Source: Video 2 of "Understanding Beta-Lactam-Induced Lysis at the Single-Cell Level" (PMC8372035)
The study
The authors film individual Escherichia coli cells treated with a beta-lactam antibiotic, build a mechanical model of the cell envelope, and test whether turgor pressure, mechanosensitive channels and cell shape affect how cells respond.

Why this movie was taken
It is part of the basic description of treated wild-type cells. It shows one representative log-phase cell of strain MG1655 during treatment with cephalexin (50 µg/mL), which inhibits penicillin-binding proteins, including the division-specific PBP3. No mechanosensitive channel is deleted and no sorbitol is added. The image is a single greyscale panel, apparently phase contrast, in which the cell appears dark on a grey background; there is no fluorescent marker. Cells were imaged at 37°C, probably under an LB-agarose pad containing the drug. The printed clock is in minutes:seconds and runs from 00:00 to 14:57; the text does not say that zero is the moment the drug was added. The stated frame interval is 0.1 s, but the file contains many repeated frames, so rely on the clock. Scale bar 2 µm; field about 16 × 13 µm.

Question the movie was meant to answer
Does the shape or appearance of a single cell change during cephalexin treatment, and if so how, where and how fast?

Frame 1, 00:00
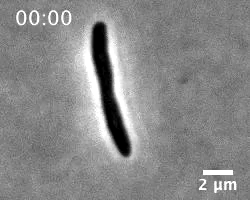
This E. coli cell is still intact and pressurised, but it has already become a filament. It is about 9 µm long and just under 1 µm wide, whereas log-phase cells in rich medium usually divide before reaching half that length or so. Its rod shape comes from a thin, cross-linked peptidoglycan wall between the inner and outer membranes, which together with the outer membrane bears the turgor of a crowded cytoplasm. Growth requires cutting the wall with hydrolases while penicillin-binding proteins insert new strands. At midcell, FtsZ recruits PBP3 to build the septum. Cephalexin acylates PBP3, so elongation continues while division stalls (PMC7082316). In other work, rapid lysis under such drugs needs an assembled division machinery, which makes midcell a likely weak point; but amidases are reported to stay off the stalled rings of filaments, so which hydrolases cut there is unsettled (PMC7082316). The movie asks whether, where and how fast the envelope gives way.

Here the cytoplasm is uniformly dark in phase contrast, so it has kept its dense contents, and the sides show no bulge. The cell bends near its middle and is about a quarter narrower there (roughly 0.7 µm against 0.9 µm along the arms), with no completed septum. That is probably an arrested division site that had begun to constrict; a simple bend would not be expected to thin the rod this much. The length suggests drug exposure began before the clock's zero, but a single frame cannot show whether the cell is still growing.

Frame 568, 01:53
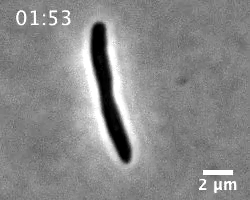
The cell is still growing fast, which settles what the first frame could not show. From pole to pole it lengthens from about 9.1 to 9.5 µm in just under two minutes, while its width hardly changes. That is 4-5%, equivalent to doubling in about 30 minutes, near the range for untreated growth in rich medium at 37°C. The side-wall machinery, in which PBP2 and RodA work with MreB, is therefore probably still inserting peptidoglycan, as expected if cephalexin mainly blocks PBP3. The lengthening is gradual, without the jump expected of an envelope failure.

One pole stays nearly still while the other advances, but this need not mean tip growth: E. coli poles are known to be largely inert, and friction with the surroundings could hold one end. The midcell narrowing neither closes nor bulges, and the cytoplasm stays dense, so any wall damage at this site has not yet produced a visible failure.

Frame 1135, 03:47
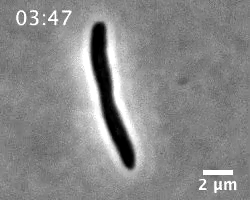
The filament keeps elongating without dividing and shows no sign of envelope failure. It grows from about 9.5 to 10.0 µm, roughly 5% in just under two minutes, in small, even steps. That is at least as fast as before (doubling in about 26 minutes), so blocked division has not slowed growth.

The midcell narrowing moves about half as far as the advancing pole, which supports the reading that wall is added along both halves rather than at the tip. Width stays nearly constant while the cell adds well over 1 µm² of side wall. PBP2 and MreB are therefore probably still working: in other work, blocking PBP2 makes E. coli widen and round up.

The narrowing neither deepens nor bulges, as expected if septal synthesis is stalled. The dense cytoplasm and absence of sudden shortening argue against major leakage or turgor loss. Gradual hydrolase damage at midcell remains possible, but would be invisible here until the wall yields.

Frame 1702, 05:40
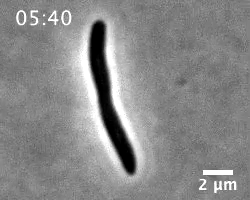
The filament is still elongating at essentially the same rate, and its envelope holds. It goes from about 10.0 to 10.5 µm, roughly 5% in just under two minutes, so the absolute increment of about 0.5 µm keeps pace with a cell that is getting longer. That fits growth along the existing side wall, with biosynthesis still supplying lipids, proteins and peptidoglycan precursors.

The pole that had stayed nearly still now also moves outward, by about 0.1 µm against 0.4 µm at the other end. This supports the earlier suggestion that friction or adhesion, rather than growth at one tip, set the asymmetry.

The narrowing at the bend is unchanged at about 0.7 µm, so constriction has neither resumed nor relaxed. No bulge appears, and the dense cytoplasm is retained. If hydrolases are thinning the wall there, the remaining wall and outer membrane still carry the turgor.

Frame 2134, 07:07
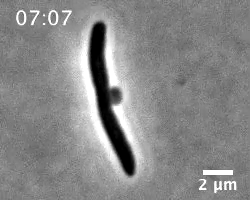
The wall has failed locally at midcell, and the filament has pushed out a membrane bulge. Elongation continued to about 10.9 µm, and at 07:05 the cell was still smooth-sided. By 07:07, under two seconds later, a rounded bulge roughly 1 µm across projects from the inner side of the narrowed bend, and both poles have drawn inward, shortening the rod by about 0.35 µm (3%). That is far too fast for growth. Turgor had kept the wall stretched, and pushing fluid and membrane into the bulge probably relieved some of that tension.

The position supports midcell as the weak point: hydrolases at the arrested division site probably cut a hole that PBP3 could not help fill. The abruptness suggests that damage accumulated unseen until the wall gave way at once. In other work, such bulges are inner and outer membrane pushed through a wall defect, often within about a second.

The bulge is paler than the rod, suggesting more dilute contents, though its thickness also affects contrast. The rod stays dark, so the cell has bulged but not lysed.

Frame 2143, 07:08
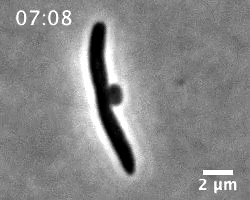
The bulge is still swelling fast, and the rod appears to be feeding it. In about a second the bulge grows from roughly 1.25 to 1.5 µm along the cell axis while projecting little further outward. The membrane may be spreading through a lengthening wall defect or flattening against the pad or coverslip, since the opening itself is unresolved.

Both poles draw in by a further 0.05-0.1 µm, shortening the rod by about 1%. The stretched wall is thus still relaxing, as expected if turgor pushes cytoplasm through the defect. The bulge also darkens, probably because it is filling with cytoplasm and thickening. That weakens the idea that it holds mostly dilute fluid. Water influx may add volume too.

Lipids cannot be synthesised this quickly, so the extra membrane probably comes from the shrinking rod and from stretching or unfolding of existing membrane. The rod stays dense and the bulge outline stays closed, so the membrane still holds without lysis.

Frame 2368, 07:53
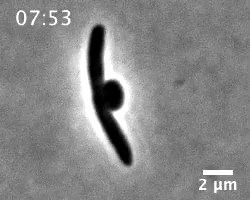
The bulge is filling with cytoplasm while the envelope settles toward a new mechanical balance, slowing as it goes. Within about 10 s the bulge lengthens from 1.5 to roughly 2 µm along the rod. It then lengthens little, rounds outward and becomes as dark as the rod. This supports the earlier reading that dense cytoplasm, rather than mostly dilute fluid, enters and thickens it.

The rod loses about 0.75 µm (7%), over a third of it in the first seconds and the rest ever more slowly. Both arms have also thinned, by roughly 5-7% from their pre-bulge width, so the wall is recoiling around the cell as well as along it. Decelerating recoil in both directions fits a stretched wall relaxing as turgor falls, perhaps with osmolyte loss adding to it. Shortening and thinning together have freed roughly 1.3-1.5 µm³ since before the bulge, whereas a bulge about 2 by 1.5 µm would hold near 2 µm³. The rod thus probably supplies much of the filling, with water uptake adding the rest unless the bulge is flattened.

The bend sharpens toward the bulge, probably because wall stress is now uneven at midcell. Both compartments stay dense, so the membrane still holds.

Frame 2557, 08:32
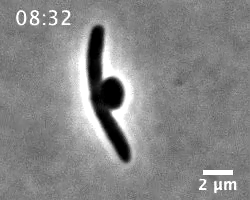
The bulged cell has entered a slow phase in which the rod keeps giving up length while the bulge gains a little volume. Over 39 s the rod loses roughly 0.2-0.25 µm (about 2%), mostly by its poles drawing inward, and any new side-wall insertion is too small to offset that. The bulge lengthens from about 2.1 to 2.25 µm and rounds further, as expected of membrane under pressure without a wall to impose shape.

Simple elastic recoil should finish within seconds, so this creep suggests that turgor is still falling. Gradual widening of the defect or osmolyte escape, perhaps through mechanosensitive channels, could cause it, but neither is visible.

The rod's outer side now forms a small corner opposite the bulge, suggesting that the remaining midcell wall acts as a hinge. The junction looks slightly paler, perhaps because the rod is thinner there, though the bulge's halo may contribute. The rod and bulge otherwise stay dark, so the cell has not lysed.

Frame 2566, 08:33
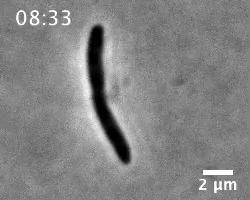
The membrane bulge has burst, and the cell is lysing. In about a second the dense 2.25 µm bulge disappears, leaving only faint grey wisps beside midcell, probably membrane fragments and spilled cytoplasm. No detached vesicle is visible, and full retraction into the rod would not readily explain the wisps. Without wall support, the membrane probably stretched past its rupture limit, letting turgor discharge.

The rod still looks dark, so it has not yet emptied completely. Its much weaker halo suggests that it has already lost dry mass, although the near-black display could hide moderate dilution. Nucleoid and large complexes may escape more slowly than ions and small proteins.

The poles move about 0.1 µm apart while contour length barely changes, so the bend sprang back once the bulge was gone, and losing the bulge caused no immediate recoil along the rod. Much of the turgor-driven recoil may already have happened, or something besides turgor may still hold the wall stretched. Midcell is dark and nearly full width again, so the pale junction was at least partly the bulge's halo. The corner on the outer side remains as a small projection, hinting that the wall there is also altered.

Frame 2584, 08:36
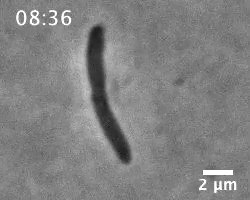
The lysing cell is losing its cytoplasm into the medium, while the wall keeps the rod's shape. Within 3 s the whole rod pales from near-black to dark grey and its halo weakens further, so dry mass is leaving both halves. Contour length and the bend barely change, as expected if turgor had already collapsed and the remaining peptidoglycan holds the form unaided.

Cytoplasmic proteins are known to diffuse at several µm² per second, so they could cross a half-cell of about 5 µm in a few seconds. Diffusion through the midcell rupture could therefore explain this pace, after an initial pressure-driven burst. The slightly darker poles fit escape from midcell, but the opening is unresolved. The remaining density is probably envelope, DNA, ribosomes and other slower material. The wisps outside fade as released material disperses.

The small outward corner opposite the former bulge is clearer now that the contents have thinned, with a faint pale line beside it, so damage or distortion at the division site outlasts the bulge.

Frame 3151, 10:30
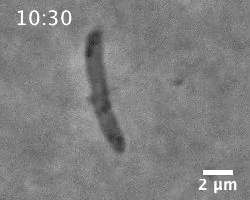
The lysed cell is becoming a ghost: its envelope is still contracting while the contents that remain separate into patches. The rod pales most in the first 20 s and only slowly thereafter, consistent with fast escape of soluble cytoplasm followed by slower loss. It shortens from about 9.6 to 8.5 µm (roughly 11%), mostly by 09:32, with little change in width. Wall stretch may have been held in by residual pressure, crowded cytoplasm or the outer membrane, which is known to share the mechanical load (PMC10469335), and released as these gave way; continued hydrolase cutting might contribute.

Dense patches emerge near both poles and on the formerly bulging side of midcell, clearest after about 09:30. They could be aggregated protein, nucleoid remnants or collapsed inner membrane; phase contrast cannot distinguish these. Opposite the former bulge, the outward corner has grown into a small nub, probably folded envelope or a membrane bleb. The rod outline persists, so much of the peptidoglycan survives: lysis needed only a local breach.

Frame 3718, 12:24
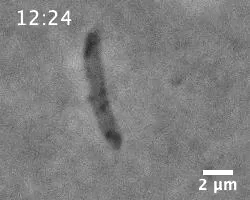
The ghost is now nearly static: most fast loss is over, and what remains is large or anchored. Over almost two minutes the rod shortens only from about 8.5 to 8.2 µm (roughly 3-4%), much more slowly than just after lysis. That fits the last relaxation of an unpressurised envelope, with continuing hydrolase cutting possible but unproven.

The contents keep sorting out: the stretches between the dense patches lose about a fifth of their remaining contrast, while the polar patches stay as dense or become slightly denser and more compact. Soluble leftovers are therefore still seeping away as retained material holds or condenses. The patches stay near both poles and along the formerly bulging side of midcell, where the material looks more broken up. Freely diffusing protein would have spread or escaped by now, so the patches are probably aggregates, condensed nucleoid or collapsed membrane trapped in the wall. The opposite nub persists.

The rod neither refills nor elongates, so there is no sign of resealing or recovery. The surviving peptidoglycan still holds a gently bent rod without turgor.

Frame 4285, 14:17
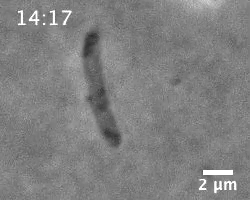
The ghost has almost reached its resting state: with no turgor and no visible growth, little besides residual loss and rearrangement remains. Over almost two minutes it shortens by only about 0.1 µm (under 2%, close to measurement error) and keeps its gentle bend, so any continuing hydrolase cutting is not dismantling the wall on this timescale.

The stretches between the dense patches look slightly paler and smoother, suggesting that the last loose material is still leaking out. Both polar patches hold their place. The midcell material changes outline from frame to frame but stays there, as a loosely held clump might. Poles and midcell are where protein aggregates are known to gather in living E. coli, because nucleoids exclude them (PMC3636022); this is compatible with aggregates, though collapsed inner membrane caught at the poles and old division site would look similar.

The nub opposite the former bulge remains distinct, so the distorted spot at the old division site is a lasting feature of the envelope.

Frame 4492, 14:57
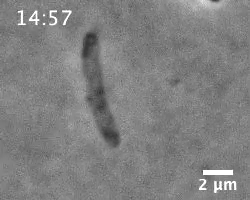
The ghost has effectively stopped changing. Over 40 s its length stays near 8 µm within measurement error, its bend and width persist, and its remaining contents neither disperse nor refill the rod. The polar patches hold their places, while the midcell clump and opposite nub vary only as much as they do between neighbouring frames. The surviving wall therefore still works as a passive shell, and no further breakdown is visible.

At the field edge, a dense neighbour with a bright halo edges into view while a nearby fixed speck shows no matching drift. It is probably an intact cell still elongating under the same drug, so lysis timing may differ between cells.

For this cell, the answer is that shape failed locally and in steps: about seven minutes of steady elongation, a bulge at the midcell constriction within two seconds, roughly 85 s of bulged survival while the rod shortened and thinned, rupture in about a second, then minutes of passive contraction. The midcell location fits PBP3 inhibition but does not prove it.

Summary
A growing E. coli cell stays rod-shaped because its peptidoglycan wall and outer membrane carry turgor, while synthases add wall as hydrolases cut it. Cephalexin blocks septal synthesis, mainly through PBP3, so this filament elongated without dividing, from about 9.1 µm at 00:00 to 10.9 µm at 07:05 (doubling time roughly 26-27 min) at nearly constant width, with a fixed midcell narrowing about a quarter thinner than the arms. Between 07:05 and 07:07 the wall gave way there, probably at an arrested division site, and a membrane bulge emerged. The bulge filled with dense cytoplasm and reached about 2.2 µm long by 08:32, while the rod recoiled to about 9.5 µm and thinned by roughly 5-9%, first quickly and then slowly. Between 08:32 and 08:33 the bulge burst. The rod paled within seconds and further over the next 20 s or so as cytoplasm escaped. The ghost shrank to about 8.5 µm by 10:30 and 8 µm by 14:57, keeping its gentle bend. Enough wall therefore survived to hold a rod without turgor, and no recovery followed.

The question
For this cell the movie answers clearly. Shape and appearance both change, after about seven minutes of steady elongation (00:00 to 07:05). The shape change starts at the midcell constriction: the bulge appears in under two seconds (07:05 to 07:07), its fastest growth lasts about 10 s, and it survives about 85 s (to 08:32). It disappears in about a second (08:33), and density then drops along the whole rod (fastest by about 08:50, slowly beyond 10:30). Slow shortening continues, nearly ending by 14:57.

The cause is answered only in part. Drug timing is unknown, and there is one cell and no untreated control. PBP3, hydrolases and turgor are inferred, since none is labelled or measured.

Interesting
The empty rod shortened about 16% after bursting, slightly more than the 13% lost while bulged. Residual pressure or a stiff outer membrane may have held the wall stretched, or hydrolases may have kept cutting. The shortening is clear, its cause uncertain. Detergent or EDTA treatment of ghosts, osmotic shock and hydrolase mutants could separate these.

Before bursting, the bulge was about 2.1 by 1.5 µm in outline, near 2.5 µm³ if equally deep. Rod shortening and thinning together freed roughly 1.5-1.9 µm³, so cytoplasm pushed out of the rod could supply most of it, with some water uptake. Confidence is moderate for the outline and low for volume, because depth is unseen and phase contrast blurs width; three-dimensional membrane imaging with a cytoplasmic marker would test it.

Dense patches persisted near both poles and at midcell, while the stretches between them kept paling. A nub marked the side opposite the bulge; it began as a small corner before the burst and lasted to the end. The patches may be aggregates, nucleoid remnants or collapsed membrane; the nub may mark damage extending around the division site. Their persistence is fairly certain, their identity is not. IbpA, DNA, membrane and FtsZ labels, with electron microscopy of ghosts, could identify both.

